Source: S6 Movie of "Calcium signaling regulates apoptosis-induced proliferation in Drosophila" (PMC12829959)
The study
The authors make "undead" cells in Drosophila eye imaginal discs by using ey-Gal4 to express the cell-death gene hid together with p35, which blocks effector caspases (ey>hid,p35, or EHP). They ask whether calcium has a role in how such cells signal, and which channels might matter.

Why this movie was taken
It is one of a set of live calcium recordings of different genotypes. This one is EHP plus UAS-TrpM RNAi, targeting a plasma membrane TRP channel; the matching control is EHP plus mock (Luciferase) RNAi, in another movie. A third-instar eye imaginal disc was dissected and imaged ex vivo in saline on a confocal microscope, in one layer. The cytosolic calcium sensor GCaMP6s (brighter when calcium rises) is driven in the ey-Gal4 area. Single panel; colours appear to be an intensity scale, probably blue low to red high, but no key is given. Stated timing: 600 frames, 1 s apart, 10 min. No clock or scale bar is visible.

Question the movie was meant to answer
What does the GCaMP6s signal do over time, and where, in an undead disc with TrpM RNAi?

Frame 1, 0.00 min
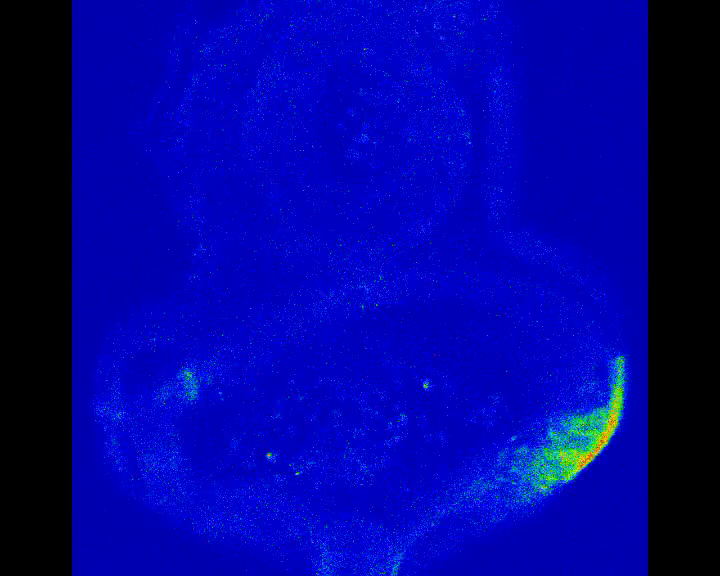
This eye-antennal disc is a folded epithelial sac: the rounded antennal part joins the broader eye part, which narrows to what is probably the optic stalk at its posterior end. In the ey-Gal4 domain, Hid releases the initiator caspase Dronc from inhibition, while P35 blocks the effector caspases that would finish the killing. In earlier work, such undead cells kept signalling: Dronc at the membrane activates Duox, which makes extracellular ROS, and JNK signalling and mitogens then drive overgrowth (PMC9754590). Cytosolic calcium can rise through IP3 receptor release from the ER or entry across the plasma membrane, and can spread between epithelial cells through gap junctions. Knocking down TrpM asks whether that channel contributes.

At the start, the GCaMP6s signal is high in one cluster of cells at a lateral-posterior margin of the eye disc, strongest along the outer edge and grading inward. A weaker patch sits near the opposite margin, isolated spots dot the interior behind the probable furrow, and most of the tissue is near baseline. A dimmer, similarly placed one-sided patch also appears in the ey-Gal4 and ey>p35 control discs, which lack Hid, so this pattern need not come from undead signalling. One frame cannot separate a passing wave from sustained elevation, and uneven sensor expression or edge-on tissue could exaggerate the rim.

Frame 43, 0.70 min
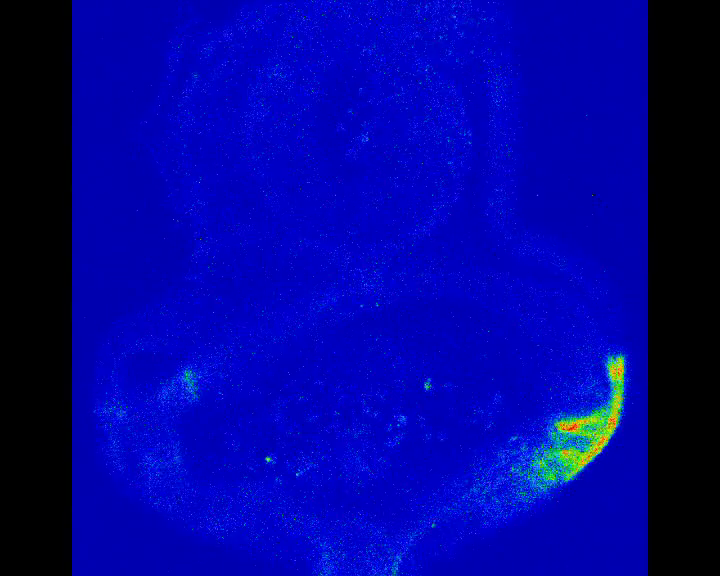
The margin cells fire new local calcium rises on top of a raised background. A group at the cluster's posterior inner edge is already completing a small rise, highest at about 0.1 min and down again by about 0.3 min; the rest of the cluster holds its signal without travelling, so the opening pattern was not a fast passing wave. At about 0.45 min calcium more than doubles within 1 to 2 s in a small group at the anterior part of the inner edge, and over the next 15 to 20 s the rise lengthens toward the outer margin. At about 0.63 min a second group of cells lights up, equally abruptly, at the anterior tip of the bright rim. The tissue outline barely moves and sensor expression cannot change this fast, so these are probably real calcium rises, although the steady rim could still partly reflect expression or geometry.

Abrupt onset followed by slower extension would fit IP3 receptor release spreading within an elongated cell or through gap junctions, but entry through other channels is possible. The rim between the two foci does not rise before the tip does, so they may be independent. The opposite patch and interior spots show no comparable rise, so TrpM RNAi leaves local activity possible here.

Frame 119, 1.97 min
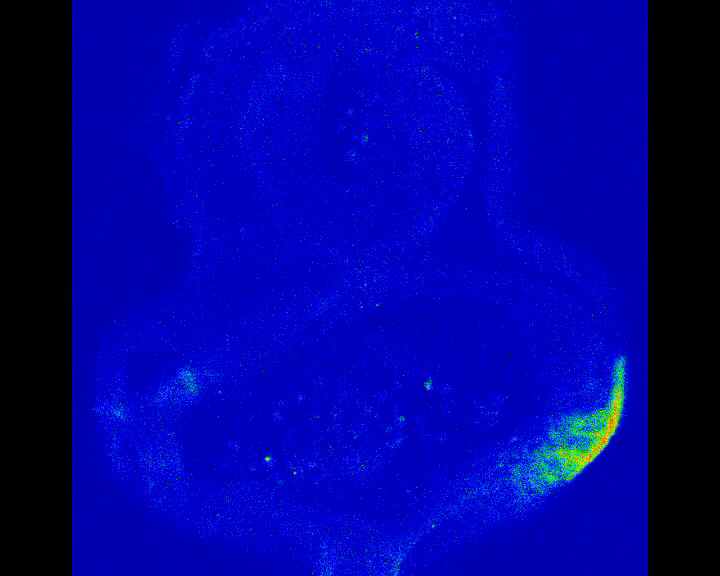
The margin cells clear both local calcium rises and return to their earlier raised level, which makes these discrete transients on top of a steady signal. At the inner edge, calcium stays above half its peak for nearly a minute while the rise shrinks back toward where it began, then drops by about 1.5 min. The anterior-tip cells stay high for about 35 s and fall at about 1.2 to 1.3 min, so they fired later but finished sooner. These different time courses, with no front passing between the foci, support separate local events.

The falls probably reflect IP3 receptors or entry channels closing while SERCA and plasma membrane pumps remove calcium; GCaMP6s itself usually decays within seconds, so tens of seconds suggests calcium stayed raised. At 1.7 to 1.8 min the same inner-edge cells fire again, smaller and for only about 10 s, so they can be re-excited within some 15 s of clearing. The rim holds nearly steady to 2 min, which fits either sustained calcium or dense sensor and edge-on tissue. TrpM-knockdown cells here can therefore both raise and clear calcium, but only a comparison with the control could show whether the knockdown alters this.

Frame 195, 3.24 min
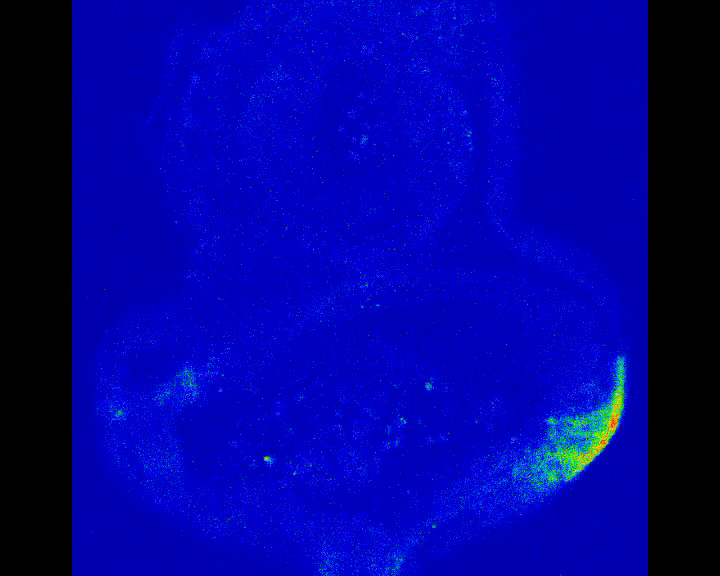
Small groups of cells along the cluster's inner edge fire brief calcium rises one after another, while the rim holds its raised level. Calcium in a point-like group at the inner corner of the cluster's anterior part about doubles at about 2.8 min and is still raised at 3.2 min. Within about 2 s of that onset, a group at the posterior inner edge rises by about half for some 6 s. At 3.1 min another group, deeper in the cluster, doubles its calcium for about 7 s, and cells where the anterior inner edge meets the rim rise from about 2.3 min and again just before 3.2 min. Each returns or fluctuates on its own schedule, so these look like separate local events, much smaller in extent than the two earlier bursts.

Brief pulses of this kind fit small releases through IP3 receptors that end before recruiting many neighbours; short openings of entry channels could look the same. A focus change is an unlikely cause because neighbouring cells and the rim do not change with them. The opposite patch and interior spots show no clear transient, and no wave crosses the disc, so activity in this TrpM-knockdown disc is confined but frequent.

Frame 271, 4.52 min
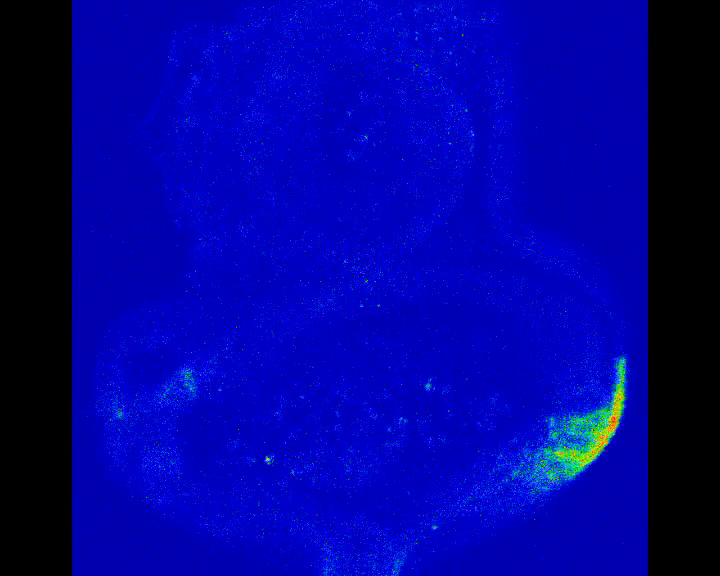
Calcium rises strongly and briefly in one narrow strip of the margin cluster, then weakly a second time, while most surrounding cells stay at their raised level. At the inner end of the strip, which runs inward from the bright rim, calcium about doubles from 3.3 min, peaks at about 3.55 min and is back down by about 3.75 min. A second rise, only about a fifth above baseline, builds from about 4.1 min and is still up at 4.5 min. The rim beside it stays steady, so a focus shift across the whole cluster is an unlikely cause.

A strong rise followed within a minute by a weak one would fit IP3 receptors releasing calcium and then firing again before SERCA has fully refilled the ER; pulsed entry through non-TrpM channels could look the same. Neither rise spreads through the cluster, so any gap-junction coupling is not carrying a wave here.

The anterior inner corner, already raised, climbs to its own peak at about 3.75 min, some 12 s after the strip, then falls to about half by 4.0 min and lingers slightly raised. That rise and fall makes it a long calcium transient rather than a fixed boundary of sensor or tissue. The opposite patch and interior spots show no clear transient.

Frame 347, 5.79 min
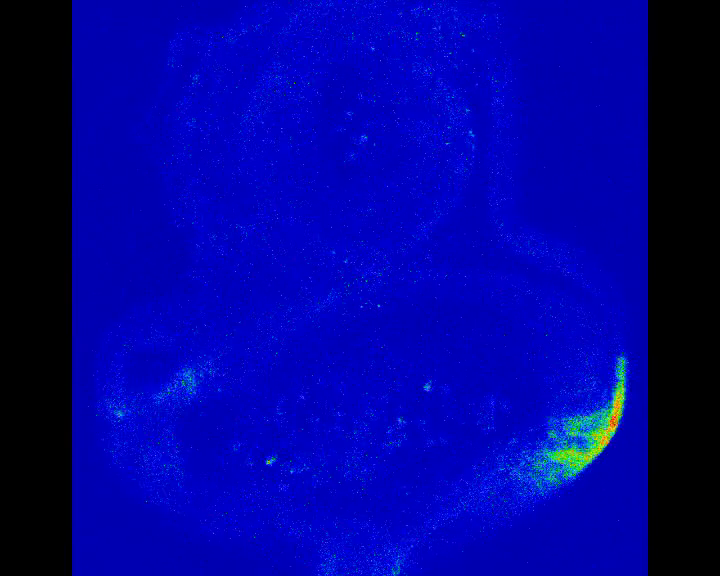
Calcium firing moves among several small groups in the cluster, ending with a second strong rise in the narrow strip. A group at the posterior inner edge doubles its calcium at about 4.7 min for some 10 s. Cells of the anterior inner edge, close to the rim, rise more modestly from about 4.9 min and subside by about 5.3 min. At about 5.4 min a cell-sized point on the inner edge beside the strip abruptly doubles its calcium for about 12 s, and some 4 s after its onset the strip itself rises, peaks at about 5.55 min and is back near baseline by 5.8 to 5.9 min.

The close timing of the point and the strip would fit a signal such as IP3 or calcium passing to nearby cells, although independent firing is possible and happens elsewhere here. The strip's two strong rises are about two minutes apart with a weak one between, so repeated release and refilling of ER stores is possible but not regular; pulsed entry through other channels also remains possible.

The rim stays high, and the opposite patch and interior spots show no clear transient. With TrpM knocked down, these cells can still fire repeatedly, but only locally.

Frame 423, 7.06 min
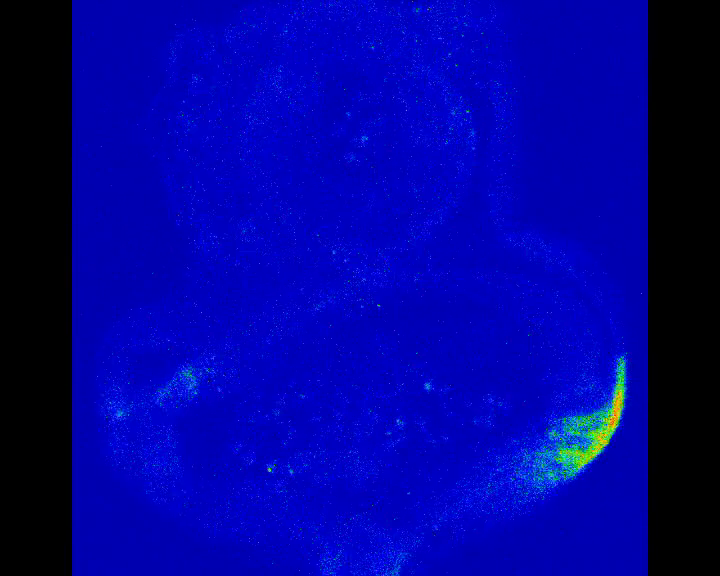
The margin cells are back at their raised level after the strip's last strong rise, and two small groups then fire briefly. Cells just inside the rim, in the anterior part of the cluster, raise their calcium by about half from about 6.3 to 6.6 min. At about 6.6 min a point near the strip's inner end doubles its calcium for about 7 s and is gone by 6.7 min. This sharp rise and fall is well above the noise and fits a local release or entry event that failed to recruit the strip, which stays near its own baseline. A strong strip rise a minute after the last does not appear; irregular, spontaneous firing at changing sites fits better than a regular release-and-refill cycle.

The rim stays high and the opposite patch shows no clear transient. One bright interior spot creeps by roughly its own width while dimmer spots nearby move less. It looks two-lobed, and a change in which lobe is brighter accounts for part of the apparent movement. It could be loose debris or a mobile cell, perhaps a hemocyte; in earlier work, hemocytes gathered behind the furrow even on control eye discs (PMC7371875). With TrpM knocked down, the raised signal here persists even between transients.

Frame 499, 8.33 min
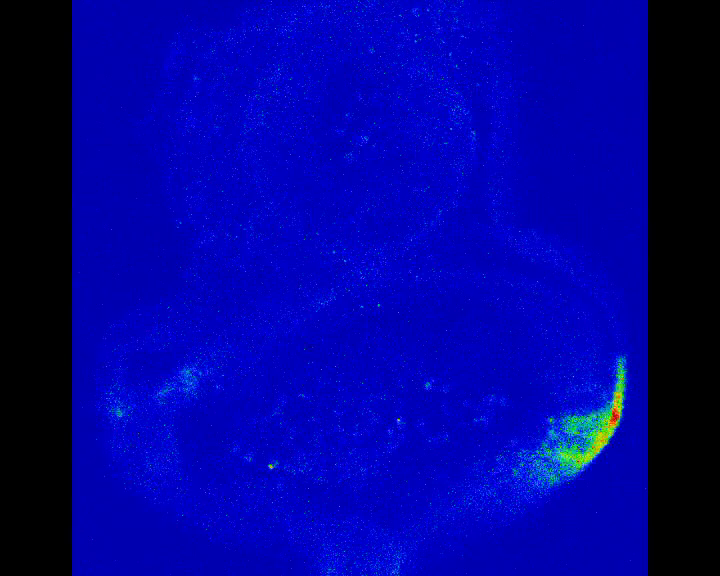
Calcium activity shifts to a small group of cells within the rim itself, where the cluster's anterior inner edge meets it, while the narrow strip rises only slightly and slowly. The rim group strengthens a little at about 7.5 to 7.7 min and eases by 7.9 min; it then climbs by about a quarter within some 10 s from 8.05 min and holds that level at 8.3 min. About 6 s before this larger rise, the inner corner of the anterior part, which was raised for minutes earlier in the movie, doubles its calcium for some 5 s. The rest of the rim changes little, so these cells are probably releasing or admitting calcium in pulses on top of their raised level, without recruiting their neighbours.

The corner and the rim group lie at opposite ends of the anterior inner edge, with no front seen between them, so the close timing may be chance. The rim pulses show that at least part of the rim signal follows calcium, although its steady portion could still reflect sensor density or geometry. The strip shows no strong rise for more than two minutes. The opposite patch shows no clear transient, so activity under TrpM knockdown remains local and irregular, with changing sites inside one cluster.

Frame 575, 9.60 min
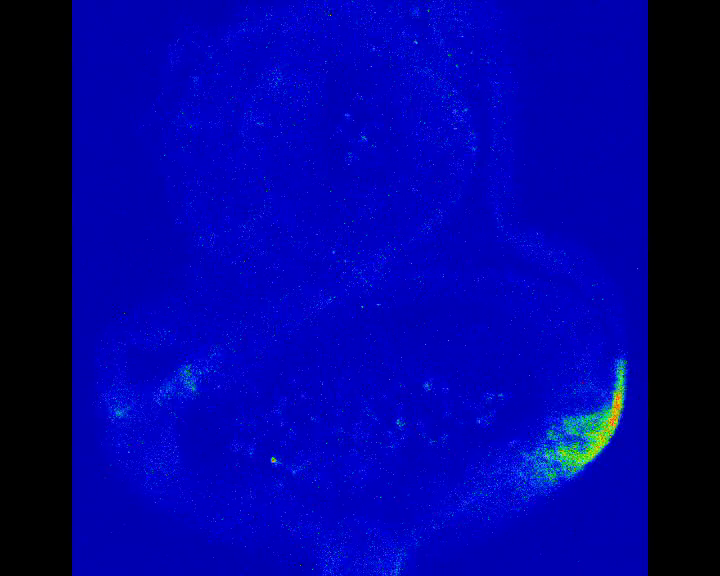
The small group of rim cells lets its calcium pulse subside, and the margin cluster settles back to its usual raised level. The rise stays high to about 8.6 min, weakens by 8.8 min and is gone by about 9.0 min, while the rim keeps its position and shape. That makes a tissue shift less likely and favours a real local transient, lasting nearly 40 s and cleared probably by SERCA and plasma membrane pumps. As it fades, a small group farther inside the anterior part raises its calcium by about a third at about 8.8 to 8.9 min. This group also fired at 6.3 to 6.6 min, so it may be acting on its own rather than taking up a signal from the rim. The narrow strip shows no strong rise.

The rim remains bright to 9.6 min, so its steady part could still be sustained calcium or dense, edge-on sensor. Its posterior stretch has dimmed by roughly a fifth since about 3 min while its anterior stretch has brightened slightly, which slow tissue movement, bleaching or calcium could each produce. The opposite patch shows no transient. Over nearly ten minutes, this TrpM-knockdown disc shows persistent signal at one margin with sporadic local rises and no disc-wide wave.

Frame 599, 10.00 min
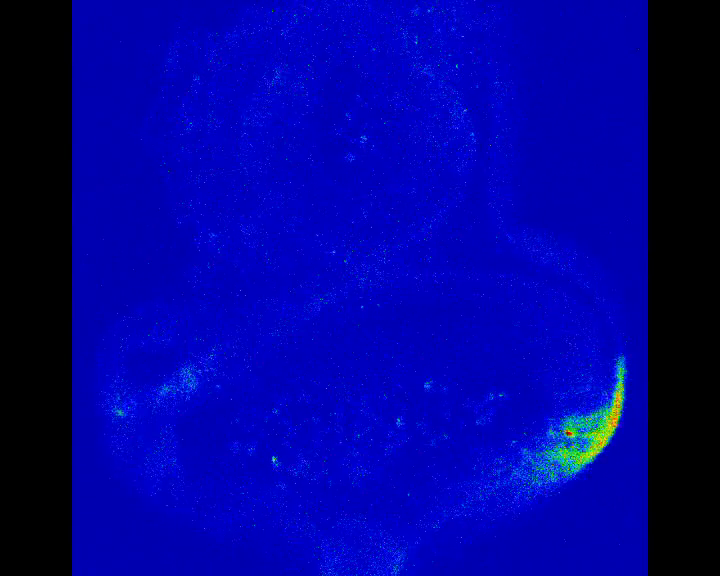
A small point inside the margin cluster, near its inner edge and about the size of one cell or less, abruptly raises its calcium just as the recording ends. It starts to rise at about 9.85 min, reaches nearly three times its resting signal by 9.92 min, brighter than most of the rim, and is still there, without spreading, at 10.0 min. An onset within about 4 s while the rim holds steady argues against a focus shift and fits a burst of IP3 receptor release or entry through another channel. A bright particle drifting into the plane is possible. The point lies in the same small area that fired the first large transient, which also began abruptly and then lengthened, so this may be the start of another, but the movie stops too soon to tell.

The opposite patch stays flat. To the end, TrpM-knockdown cells in this disc still produce abrupt local rises at one margin, with no disc-wide wave. The mock-RNAi disc has raised signal and brief rises over a much larger part of the eye tissue, so TrpM loss may limit where calcium activity occurs, although one disc of each genotype cannot establish that.

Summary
In this disc, cells driven to express hid and p35 with TrpM knocked down keep a raised GCaMP6s signal in one lateral-posterior margin cluster and add frequent, brief, local calcium rises. Hid activates Dronc while P35 blocks effector caspases, so the cells survive and, in earlier work, signal through ROS and JNK (PMC9754590). Calcium may enter the cytosol from the ER through IP3 receptors or across the plasma membrane, and pumps remove it.

The largest transients began at 0.45 min at the cluster's inner edge, lengthening toward the rim for nearly a minute, and at 0.63 min at its anterior tip, for about 35 s. Most later rises lasted 5 to 15 s: inner-edge groups near 1.7, 2.9, 3.1, 4.7, 5.4, 6.6 and 8.0 min, and a narrow strip, strongly at 3.55 and 5.55 min with a weak rise between. An inner corner stayed raised for over a minute from 2.8 min, and a rim group for nearly 40 s from 8.1 min. A cell-sized point fired from 9.85 min, where the first transient had begun. No wave crossed the disc, and the opposite patch showed no transient.

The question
The movie answers what this disc does: GCaMP6s stays high at one eye-disc margin throughout, with about two dozen brief rises at changing sites, nearly all within that cluster (0.70, 3.24, 5.79, 8.33 and 10.00 min). The rest of the ey-Gal4 area shows little change.

The other movies suggest a reduction. Raised signal covers about six times less area here than in the mock-RNAi disc, where it spreads round the eye part and brief rises are more numerous and widespread. The extent here is close to the ey-Gal4 and ey>p35 discs, which also have a dimmer one-sided patch with some local rises; the Dronc-RNAi disc shows almost no raised signal. So TrpM RNAi leaves local activity, but the widespread signal of undead tissue is absent. This rests on one disc and one plane per genotype, with unknown sensor level and display scale, and the RNAi disc is not visibly overgrown, so less calcium could be cause or result of weaker undead signalling. An earlier study states that TRP channels are essentially not expressed in imaginal discs (PMC5317010), so knockdown and specificity need proof.

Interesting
1. The steady signal is strongly one-sided, and a dimmer version occurs without Hid. It may be a normal feature of the ey-Gal4 pattern, such as more sensor there, or a local stress such as dissection damage. Confidence is high in the asymmetry, low in the cause. Test: co-express tdTomato for a ratio, image in depth, and stain for Dronc, ROS and JNK reporters.

2. Transients stay local and irregular. In wing discs, travelling waves need IP3 receptors, ER stores and gap junctions (PMC5317010); weak coupling or low IP3 could confine them here. At 5.4 min a point fired about 4 s before the adjacent strip, a possible short relay. Confidence is high that the rises are real and local, low for the relay. Test: map coupling by dye transfer, alter Inx2 or IP3 receptor levels, and remove external calcium.

3. One interior spot creeps by about its own width (0.00 to 10.00 min), partly because its two lobes change in brightness. It could be a hemocyte or loose debris. Similar interior spots occur in the ey-Gal4 disc, and hemocytes gather behind the furrow on control discs (PMC7371875), so it need not relate to undead cells. Confidence is low. Test: image with an independent hemocyte marker, such as Hml-driven dsRed, and stain for NimC1.

